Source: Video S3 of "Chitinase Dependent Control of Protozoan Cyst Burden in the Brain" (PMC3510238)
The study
T. gondii forms long-lived cysts in the brain, with chitin in the cyst wall and many bradyzoites inside. The authors study mouse macrophages and chitinases, and film cysts in culture under different conditions (alone, with macrophages, with chitinase, with a chitinase inhibitor).

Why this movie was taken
It is the added-enzyme condition. Cysts of the Me49 strain, isolated from brains of chronically infected mice, were placed in a 96-well plate with Trichoderma chitinase (10 µg/ml in the caption, 20 µg/ml in the main text). The caption says wild-type mouse bone marrow-derived macrophages were also present; the main text describes enzyme added to cyst cultures and does not mention macrophages, so this is unsure. Single grey-scale transmitted-light panel, no fluorescent marker, 37°C, 5% CO2. Images were collected every 10 min. The caption says 14 h, but the file has only 30 frames (about 5 h if none were skipped), so the real span is unsure. No clock or scale bar is given.

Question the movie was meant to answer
How do the cyst and its surroundings behave over time with added chitinase?

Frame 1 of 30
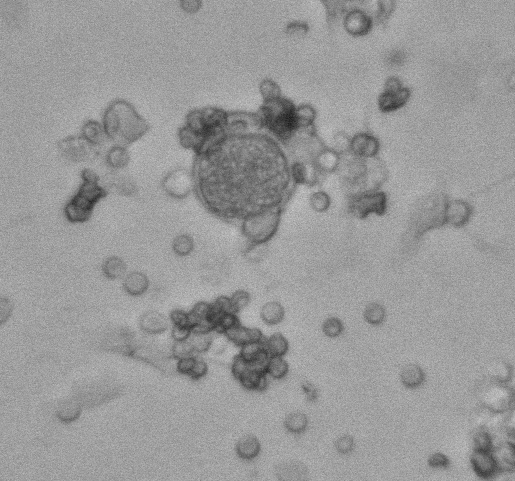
The large sphere is a Toxoplasma tissue cyst, a modified parasitophorous vacuole in which slow-growing bradyzoites persist for long periods inside a neuron. Its wall forms beneath the vacuole membrane from glycoproteins and sugar polymers. The wall keeps the parasites together and shields them, while still letting small molecules through. Much of its strength comes from the mucin-like glycoprotein CST1; brain cysts lacking it break under mechanical stress (PMC3873430). Chitinase has been reported to degrade the wall and free bradyzoites, but whether it contains true chitin is disputed, since no chitin synthase is known in the parasite or its mammalian hosts (PMC7056803). The experiment therefore asks whether cutting a chitinase-sensitive component weakens the wall enough for the cyst to collapse, burst or release bradyzoites.

At this point the cyst is intact: its outline is smooth and round, a thin continuous rim encloses it, and its interior is evenly granular, as expected of tightly packed bradyzoites that cannot be resolved singly here. No parasites are seen spilling out. Clumped cells and rounded, membrane-like sacs press against the wall. The sacs could be remnants of host tissue or blebbing cells, and their contact alone does not show wall damage.

The many small, uniform discs nearby, about a fifth of the cyst's width, are probably red blood cells carried over from the brain preparation; if so, the cyst is roughly 30 µm across. A few larger, tapered or spread cells could be macrophages, but without a marker their identity, and any attack on the cyst, remains open.

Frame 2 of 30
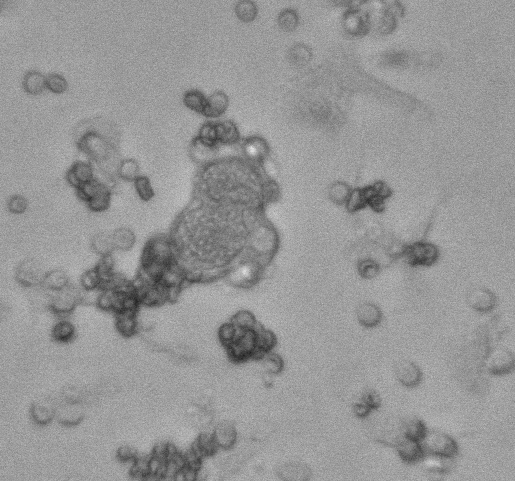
The cyst has lost its spherical form and is now two-lobed, with a smaller granular lobe joined to a larger one across a shallow waist. One explanation is that chitinase has begun cutting the wall polymer, so that a softened patch yields and the packed bradyzoites bulge into it. The larger lobe is about a tenth narrower than the original sphere, and the volume of the two lobes, estimated from their outlines, is close to the original, which fits reshaping better than loss of contents. Both stay evenly granular, and no bradyzoites are seen escaping.

The enzyme is not the only candidate. Nearly all the loose red cells and clumps have moved. In the study's companion movies loose cells rearrange this strongly when macrophages are present but stay largely in place when cysts are alone, so crawling cells may be pushing and pulling here, although stirring or settling cannot be excluded at the start. The cyst may have been deformed mechanically, or have rolled to expose an existing lobe or a second cyst pressed against it. Clear, membrane-bound sacs now flank the larger lobe; they could be fluid-filled blebs or attached host material. No macrophage can be identified at the wall.

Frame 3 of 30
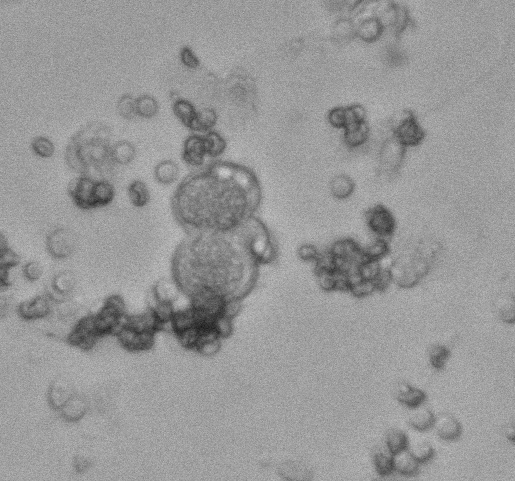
The parasite mass is now divided almost completely into two compartments, or shows itself to be two neighbouring cysts. Each half is round, with its own granular core and rim, and a notch separates them. Neither core is as wide as the original sphere (roughly 80 to 85% of its width), yet their volumes, estimated from the outlines, together come close to the original. A second cyst merely turned into view would not shrink the first, so one cyst redistributing its contents into two linked compartments remains at least as likely as two cysts lying together. A softened wall could yield this way, as could squeezing by surrounding cells.

In the upper body, a clear crescent holding two bright inclusions separates the bradyzoite-filled core from an outer membrane. The core keeps a sharp edge, so its wall is probably still holding, and the crescent could be swollen remnants of the host cell around it. Fluid entering beneath a loosened cyst wall would look similar.

Both cores remain densely granular, with no visible bradyzoite release. Red cell clumps cling to the lower body while most loose cells have moved again, so mechanical force continues to compete with chitinase as an explanation.

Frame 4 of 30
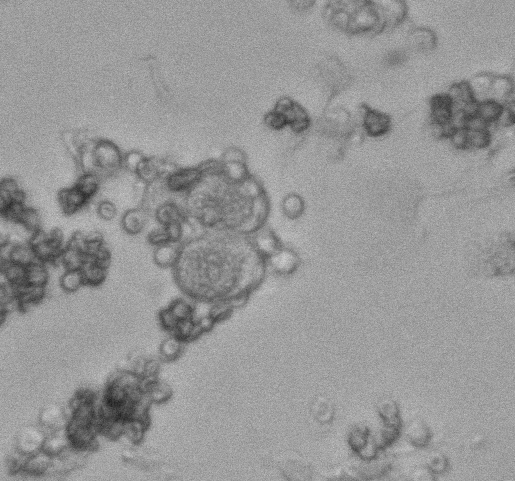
Both cysts, or both halves of a divided one, are holding together. The bodies keep nearly the same size and orientation and the waist has not deepened, so whatever reshaped them has slowed; this argues against a pinch that is still tightening but does not tell two adhering cysts from one already divided. Their parasite-filled cores remain granular, and no bradyzoites are seen leaving. The lower core looks coarser, but a change of focus could cause that as easily as loosening of the packed parasites.

The lower body now also shows a pale crescent between its core and the outer membrane, like the upper one. A space in both bodies could be leftover host cytoplasm or fluid gathering under the membrane; neither shows that chitinase has opened the wall.

Most of the change is outside the cysts. Probable red cells now line the upper body and the waist, and larger clumps have arrived nearby. They stick to one another and to host debris, and could have been carried by drift or dragged by crawling cells. No macrophage can be identified at the wall.

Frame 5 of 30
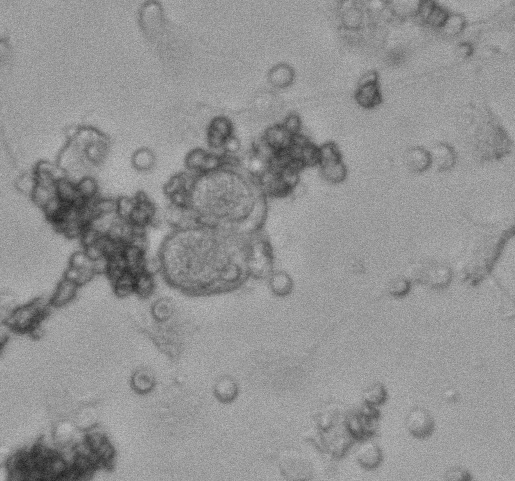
The cysts are still holding their parasites, while the red cells and debris around them gather into larger aggregates. The upper core keeps a sharp rim and granular contents, and the clear space between it and the outer membrane is now more obvious on one side. This fits a wall-bound cyst inside a looser host envelope, although fluid collecting there cannot be excluded. The lower cyst also remains granular and similar in size. A small round profile at its edge could be a vesicle or an overlying cell, and no bradyzoite release is visible.

A clump has reached the upper cyst, and those beside the lower cyst have joined into one mass with a drawn-out strand. Its elongated cells suggest tension, so drift and sticking, as I proposed earlier, may not be the whole explanation: adherent cells, possibly macrophages, could be pulling the material together. Flow stretching a sticky clump would look similar. Faint, flattened shapes nearby may be spread cells, but none is seen attacking the wall.

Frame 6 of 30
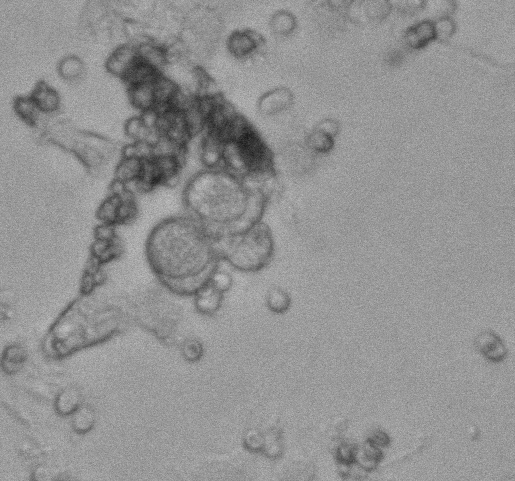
Adherent cells now look like the main force gathering the debris. The strand has become a nearly straight cord of probable red cells, running from the large aggregate to a spread, elongated cell with a broad, thin skirt. That geometry suggests actomyosin traction from an anchored cell, and it strengthens the pulling idea over passive drift, although flow could also straighten a sticky cord. The cell could be a macrophage, but its shape does not settle that. The clumps have merged into an arch pressed against the upper cyst.

Both cores remain round, granular and sharply rimmed, with no bradyzoites seen leaving, but they are no longer unchanged. The lower core has become compact, about 80% of its earlier width along its long side, with a clear crescent around it, and both cores look paler, as if less densely packed. A separate, paler rounded lobe now sits beside them. Contents may have moved into that lobe through a yielding wall, or the cluster may have rotated or been tugged to expose a host-derived bleb. Focus or a turned, flattened cyst could exaggerate the shrinkage, and the intact core margins argue against an open breach.

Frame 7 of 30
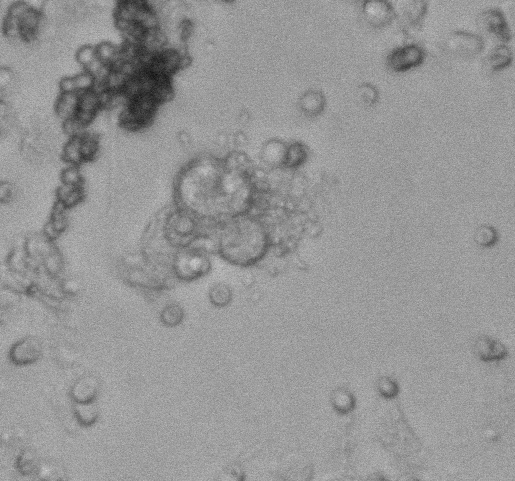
The parasite mass has probably begun to fail. The lower body's granular, sharply rimmed core is gone within one interval, leaving only a thin, pale outline beside smaller vesicles. The upper body has also changed: its separate core margin and surrounding crescent are no longer seen, and a single rounded outline, wider than the earlier core, now holds bright, uneven patches. At the same time a cloud of fine granules and tiny vesicles has appeared on the far side of the cluster. This is the first good candidate for rupture: weakened inner walls may have given way and let contents mix with the space around them or leak out. The granules cannot be identified as bradyzoites, and most look round rather than crescent-shaped, so burst host blebs could also supply them. Rotation or focus may have hidden the core margins, and the pale outline could be a spread cell. The paler rounded lobe beside the cores appears to persist, smooth-rimmed and slightly larger.

The red-cell aggregate has pulled off the upper cyst, and its cord and the cell at the cord's end have shifted too. If this is the same cell as before, it is mobile rather than a fixed anchor. Detachment could have torn a chitinase-softened wall, so enzyme and mechanical force cannot be separated.

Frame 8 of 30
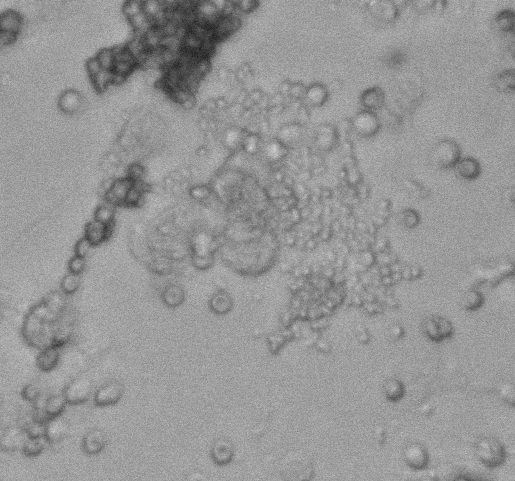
The upper cyst has now very probably burst, and its packed contents are spreading over the dish. The sharp, dark rim seen ten minutes earlier is gone, leaving a dim, creased remnant with angular edges, while hundreds of small, similar-sized bodies fan out from the far side. The fan is wider than the cyst, far more than the small cloud seen before, so that cloud was probably the first leak, and both granular bodies may have fed it. The smooth lower lobe keeps a curved rim but has also lost definition.

The bodies are probably bradyzoites, but they look rounded, less than half a red cell across and shorter than the usual crescent, so they may be damaged parasites, parasites seen end-on, or vesicles.

Chitin loss could have weakened the wall, but traction remains possible: the red-cell cord has separated from the main aggregate, and the cell at its other end looks more compact, as if contracted.

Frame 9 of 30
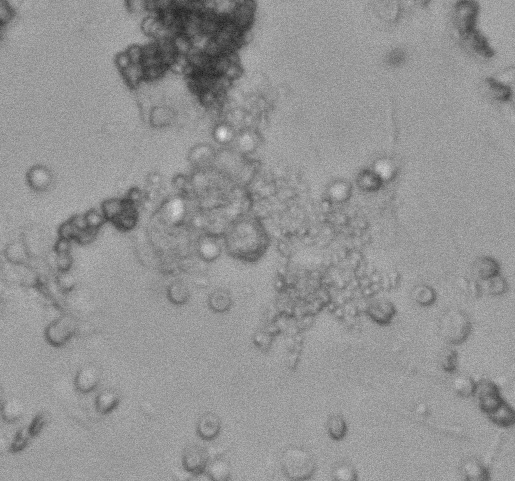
The cyst's emptying looks like a brief burst that is now largely over. The fan of probable bradyzoites has not widened; it has thinned near the aggregate and drawn in toward its denser lower part, so my description of contents still spreading does not hold for this interval. The small bodies stay in clumps and short strings, probably held by sticky cyst matrix or host debris rather than gliding apart. The missing ones may have drifted, left focus or been taken up by cells, but no uptake is visible.

The remnant is settling into a creased, vesicle-studded cluster. Its lower rounded body is smaller, with a thicker, more angular rim, as expected of a slack envelope folding after losing pressure, though a shrinking host bleb is possible.

The red-cell cord has bent, so its tension has eased. Where the compact cell sat, a thin, branched cell now lies nearby, perhaps the same cell respreading. A straight-edged, membrane-like sheet below the large aggregate suggests another adherent cell holding it, possibly a macrophage.

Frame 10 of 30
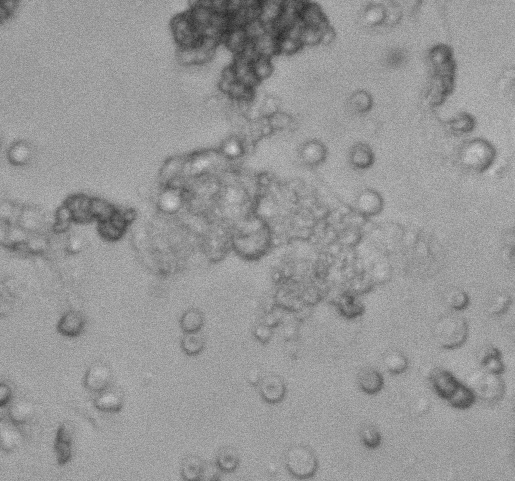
The burst cyst is not re-forming, and its released contents still cling to the remnant. The shed mass has kept about the extent it had ten minutes ago and its count of small bodies has not fallen, so the contraction seen in the last interval has paused. Single bodies look less crisp, and the denser lower part is more web-like, while one trailing string has shortened. Sticky matrix could be holding the probable bradyzoites together, or a thin cell could be covering them. The parasites themselves may also not be moving: bradyzoites freed from cysts with trypsin mostly failed to glide in the first minutes (PMC8683080). A faint, sheet-like outline now borders the mass on its outer side, possibly a macrophage margin, but no engulfment can be followed and focus may blur single parasites.

The lower rounded body has regained a smooth, curved rim, which weakens my reading of it as a slack, folding cyst envelope; a fluid-filled host bleb is likelier.

The red-cell cord has shortened and curled beside a broad, granular spread cell, and the large aggregate has moved, losing the straight-edged sheet beneath it. Both fit continued handling by motile adherent cells, though drift could contribute. Chitinase's own share remains unresolved.

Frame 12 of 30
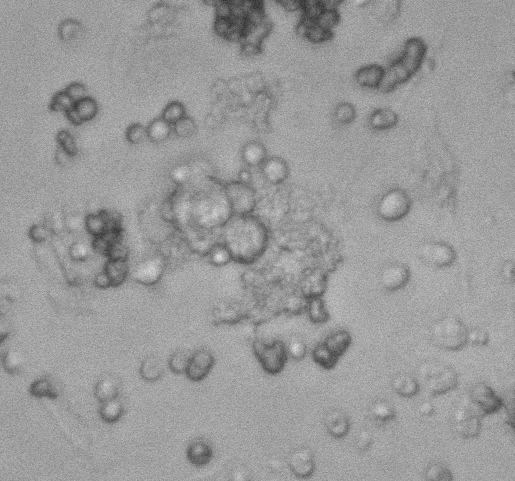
The burst remnant is rounding up again as membrane-bound compartments, while its released contents stay stuck beside it. A distinct, rimmed body with bright, uneven contents now stands where the upper cyst had collapsed, so my earlier picture of that remnant as simply creased and emptied was too strong. It could be a surviving compartment turned into view, a resealed envelope, or a swelling host cell. The lower body has clearly enlarged, mostly in the last ten minutes, and another rounded lobe fills the angle between them. Water entering through leaky or osmotically stressed membranes probably explains this swelling, which needs no chitin cleavage.

The shed mass was briefly drawn into angular arms, then became compact with a ragged lower edge. It behaves as a cohesive matrix, perhaps pulled by a thin cell, rather than as bradyzoites dispersing by gliding. A smaller granular patch now lies apart near the large aggregate, which has split in two, and the red-cell cord has bunched against the neighbouring spread cell. Both fit pulling by cells, or drift; no engulfment is visible.

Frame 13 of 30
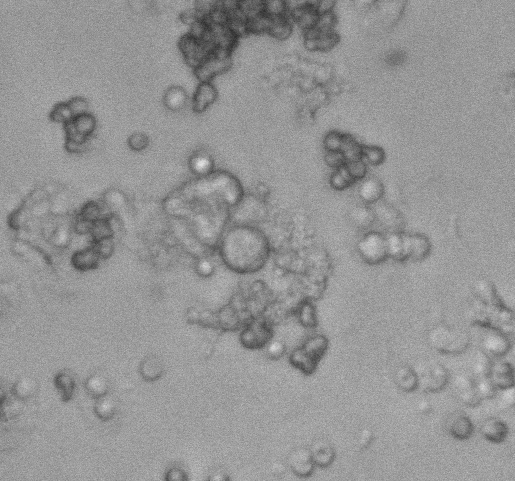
The upper remnant behaves like a slack, deformable envelope rather than a cyst that has resealed. Its rounded body has given way to a folded form, with one domed, bright-filled lobe above a creased, tapering part. This weakens my earlier reading that it was rounding up, though rotation could contribute. The lower body has stopped enlarging and is now an almost perfect sphere with a smooth rim and even, fine contents. That fits a sealed, fluid-filled bleb that has reached osmotic balance, but a small surviving cyst cannot be excluded.

The shed contents remain stuck together. Their lower part has gathered into a coarser, vesicle-like clump around attached red cells, with a tail drawn out to one side, which suggests pulling by a thin cell or drift. Nearby, the flattened cell beside the bunched red cells shows a broad, thickened margin, as a spreading macrophage might, yet no uptake is seen. The large aggregate is continuous again, so its split was temporary or only apparent at the edge of view.

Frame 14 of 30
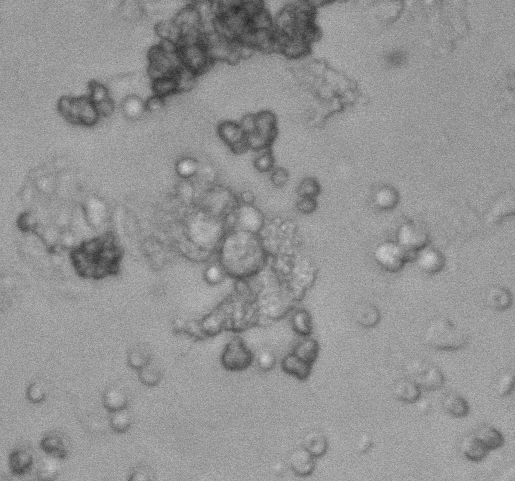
The upper remnant is losing its remaining form as a single envelope. Within one interval its dark, domed fold has flattened into a low-contrast, vacuole-filled patch with a blurred margin. A slack membrane may have collapsed onto the dish, or the structure may be an adherent host cell respreading, since it now resembles the vacuolated spread cell nearby; a focus change could exaggerate the loss of rim. The lower sphere stays rounded and sharply bounded, and the paler lobe above it has become a compact vesicle, so some membranes still seal even though the cyst does not re-form.

The shed contents remain cohesive, and their lower part has drawn into a tighter wedge with a tail, while a red-cell clump has come away from it. Beside the spread cell, the red cells have packed into one dark, knobbly mass whose outlines are hard to separate. That suggests active compaction, possibly early macrophage uptake, but internalisation is not shown. The granular patch near the large aggregate now has a ragged, folded edge, so it may be a thin cell or membrane sheet rather than released bradyzoites.

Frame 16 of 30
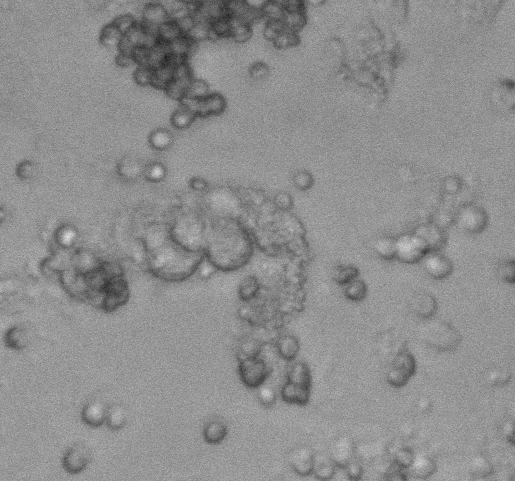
The burst remnant is swelling again as several membrane-bound compartments, so I was wrong to describe its upper part as collapsing. Within ten minutes its flat patch regained a curved rim around a bright inner lobe, and it has since broadened into a larger, vacuole-like body. The neighbouring vesicle has expanded in steps, while the lower sphere has stayed close to the same width, so the swelling is confined to certain compartments. Water entry into leaky compartments, or vacuoles growing in a damaged host cell or a macrophage, could explain this; none indicates a rebuilt cyst wall.

The shed material has retracted its tail and spread into a granular sheet with a scalloped margin. This strengthens the idea of a thin adherent cell covering or carrying it, although cohesive matrix relaxing would look similar.

Nearby, the spread cell has contracted into a compact oval body tightly associated with the red-cell mass. That fits a macrophage gathering or engulfing red cells, but overlap could mimic uptake. The loose red-cell clump has joined the large aggregate, probably by drift and adhesion.

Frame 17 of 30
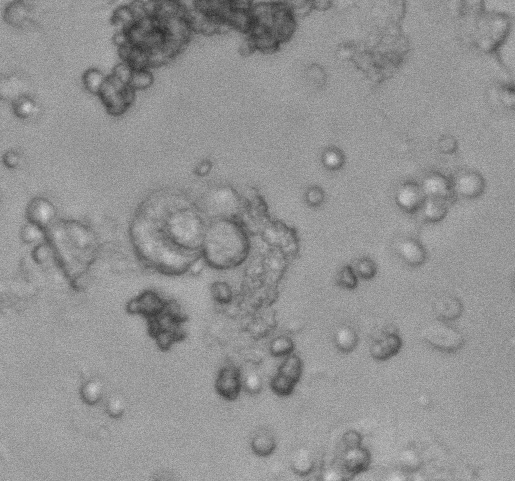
The red-cell mass has come free of the spread cell, so my suggestion that this cell was engulfing it now looks wrong; at least most of the mass was only stuck to its surface. It lies about its own width away as a compact, knobbly clump that keeps its shape, so its red cells now adhere firmly to one another. The cell left behind has become a pale triangle with one straight, taut edge ending in a point. That shape fits an adherent cell under actomyosin tension, possibly a macrophage whose grip failed, although drift could have carried the clump off.

The largest compartment of the burst remnant has rounded into a nearly complete, smooth-rimmed sphere enclosing a separate vesicle, while the neighbouring sphere has barely changed. Such selective, nested swelling suggests water entering one sealed host compartment rather than a cyst wall re-forming.

The shed sheet has narrowed and coarsened without visibly scattering, again consistent with contracting matrix or a thin cell.

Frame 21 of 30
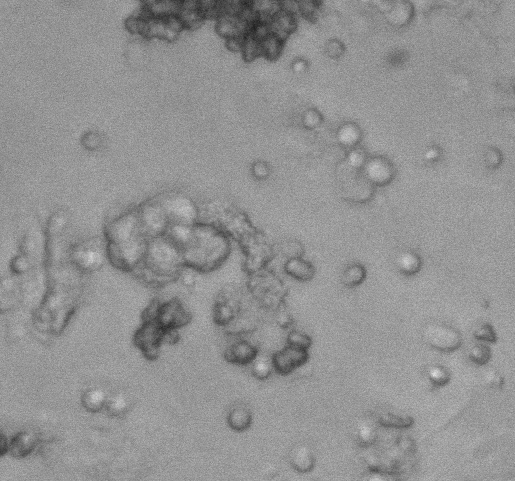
The burst remnant now behaves more like one vacuolated cell or membrane bag than a single swelling compartment. Its large sphere kept its shape at first, then lost its clear nested vesicle, and in the last ten minutes it broke up into several rounded vesicles under a shared, angular outline. Vacuoles forming in a damaged or debris-laden host cell could explain this, as could rotation of clustered blebs. The smaller sphere has become oval, briefly pointed toward the shed strand, so the strand may be pulling on it.

The shed material first drew back against that sphere, then extended again as a granular strand. Beyond it, a pale, thin disc has persisted with red cells fixed around its margin. This strengthens the idea of a flattened adherent cell, possibly a macrophage, holding cells and debris at its edge, though no uptake is visible.

The neighbouring triangular cell flattened, then lengthened along a straight edge, so it is probably still remodelling its cytoskeleton, while the freed red-cell clump only turned and shifted slightly.

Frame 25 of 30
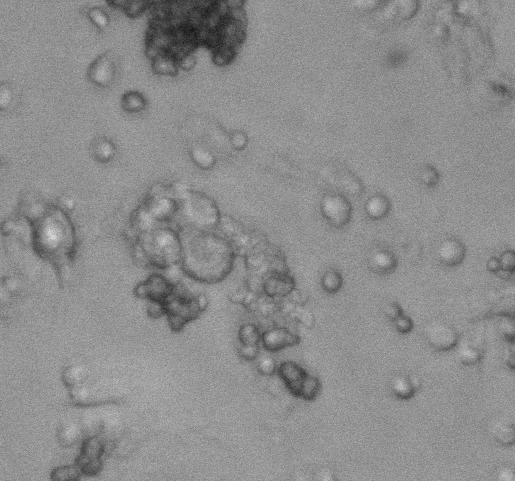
Motile adherent cells are now the most active part of the culture. A thin, spread cell carrying a small round body on its edge has come from beside the large aggregate, passed beneath it and stopped just short of the burst remnant. Over the last half hour its round body has travelled about four red-cell widths. Its changing, extended shape fits crawling, which strengthens the case for macrophages, though it neither touches the cyst material nor visibly engulfs anything. The triangular cell beside the remnant has drawn up into a thick, dark-rimmed body with a tapering tail, probably retracting its adhesions.

The remnant has not emptied further. Its shared angular outline has given way to separate rounded lobes, and the oval sphere has filled out into a larger, smooth one. Slack, sealed membranes taking up water would explain this, and the pull I inferred on that sphere has eased.

The pale disc I read as a flattened cell has not lasted: its red cells have slipped into a trailing row, while the shed material has relaxed into a broader granular patch. A loose matrix holding debris is now at least as likely there.

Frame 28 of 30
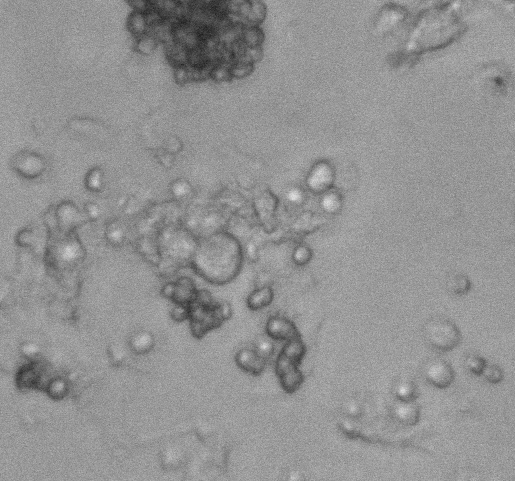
The burst remnant is behaving increasingly like an adherent, vacuolated cell with a sealed bleb attached. Its rounded lobes first shared a scalloped rim, then in the last ten minutes flattened into a thin granular sheet spreading along both sides, while the large sphere kept its size and smooth edge. A cell respreading would do this, as could slack vesicles collapsing; a loss of focus is less likely, because the adjoining sphere stays sharp.

The shed material let go of its trailing red cells, shortened into a strand, then swung outward into a broad band continuous with the sheet. The red cells left behind stuck together into a curved chain. This favours a cell carrying the debris over passive matrix, but bradyzoites cannot be picked out and no uptake is visible.

The neighbouring thick cell has spread thin again, so its retraction was temporary. The crawling cell stretched out and faded from beside the remnant without making contact. Both fit motile macrophages, still unproven.

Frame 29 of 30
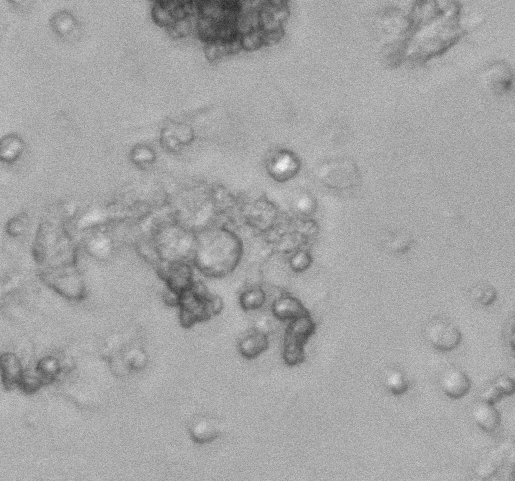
The burst remnant is still remodelling its edges while its sealed core holds steady, which fits an adherent cell carrying debris better than an emptied cyst wall. The large sphere and the granular lobe beside it have kept their size, so water entry there is probably balanced for now. On the outer side, the broad band has broken up into rounded, granular, vesicle-like lumps. A spread margin ruffling or blebbing would do this, as would cohesive matrix contracting; the lumps cannot be identified as bradyzoites.

Toward the neighbouring thin cell, a straight-edged strand now nearly bridges the gap, suggesting a process under tension, though which cell made it is unclear. That neighbour has drawn into a sharper, wedge-ended outline, and the red-cell mass has been drawn against the remnant.

The crawling cell may not have left, as I implied: a compact cell with a thin trailing process lies near where it faded. Most loose red cells also shifted, so drift contributes, and no engulfment is visible.

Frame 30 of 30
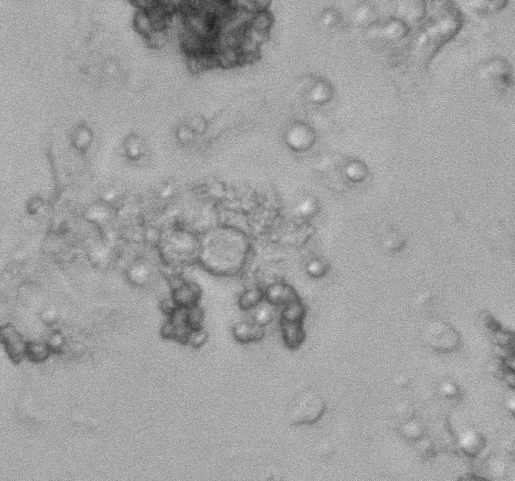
The neighbouring adherent cell has respread, and the tension I inferred between it and the remnant has eased. Its dark, wedge-ended outline has flattened into a faint sheet with a thin process pointing away, and the straight strand has given way to granular material dotted with small vesicles. Repeated cycles of contraction and spreading suggest a living, motile cell, probably a macrophage. The red-cell mass has sagged from the remnant onto a narrow neck, its cells now easier to tell apart, so they were adhering rather than engulfed.

The remnant's outer lumps have flattened into a ragged granular sheet. Its large sphere is still smooth-rimmed and within the range of widths it has shown over the last hour. That steadiness fits a sealed compartment near water balance rather than a rebuilt cyst.

By the end, the cyst has not re-formed and its contents remain largely stuck nearby. Early rupture fits chitinase weakening the wall, but this movie alone cannot separate that from cell traction or handling, and the fate of the bradyzoites stays unresolved.

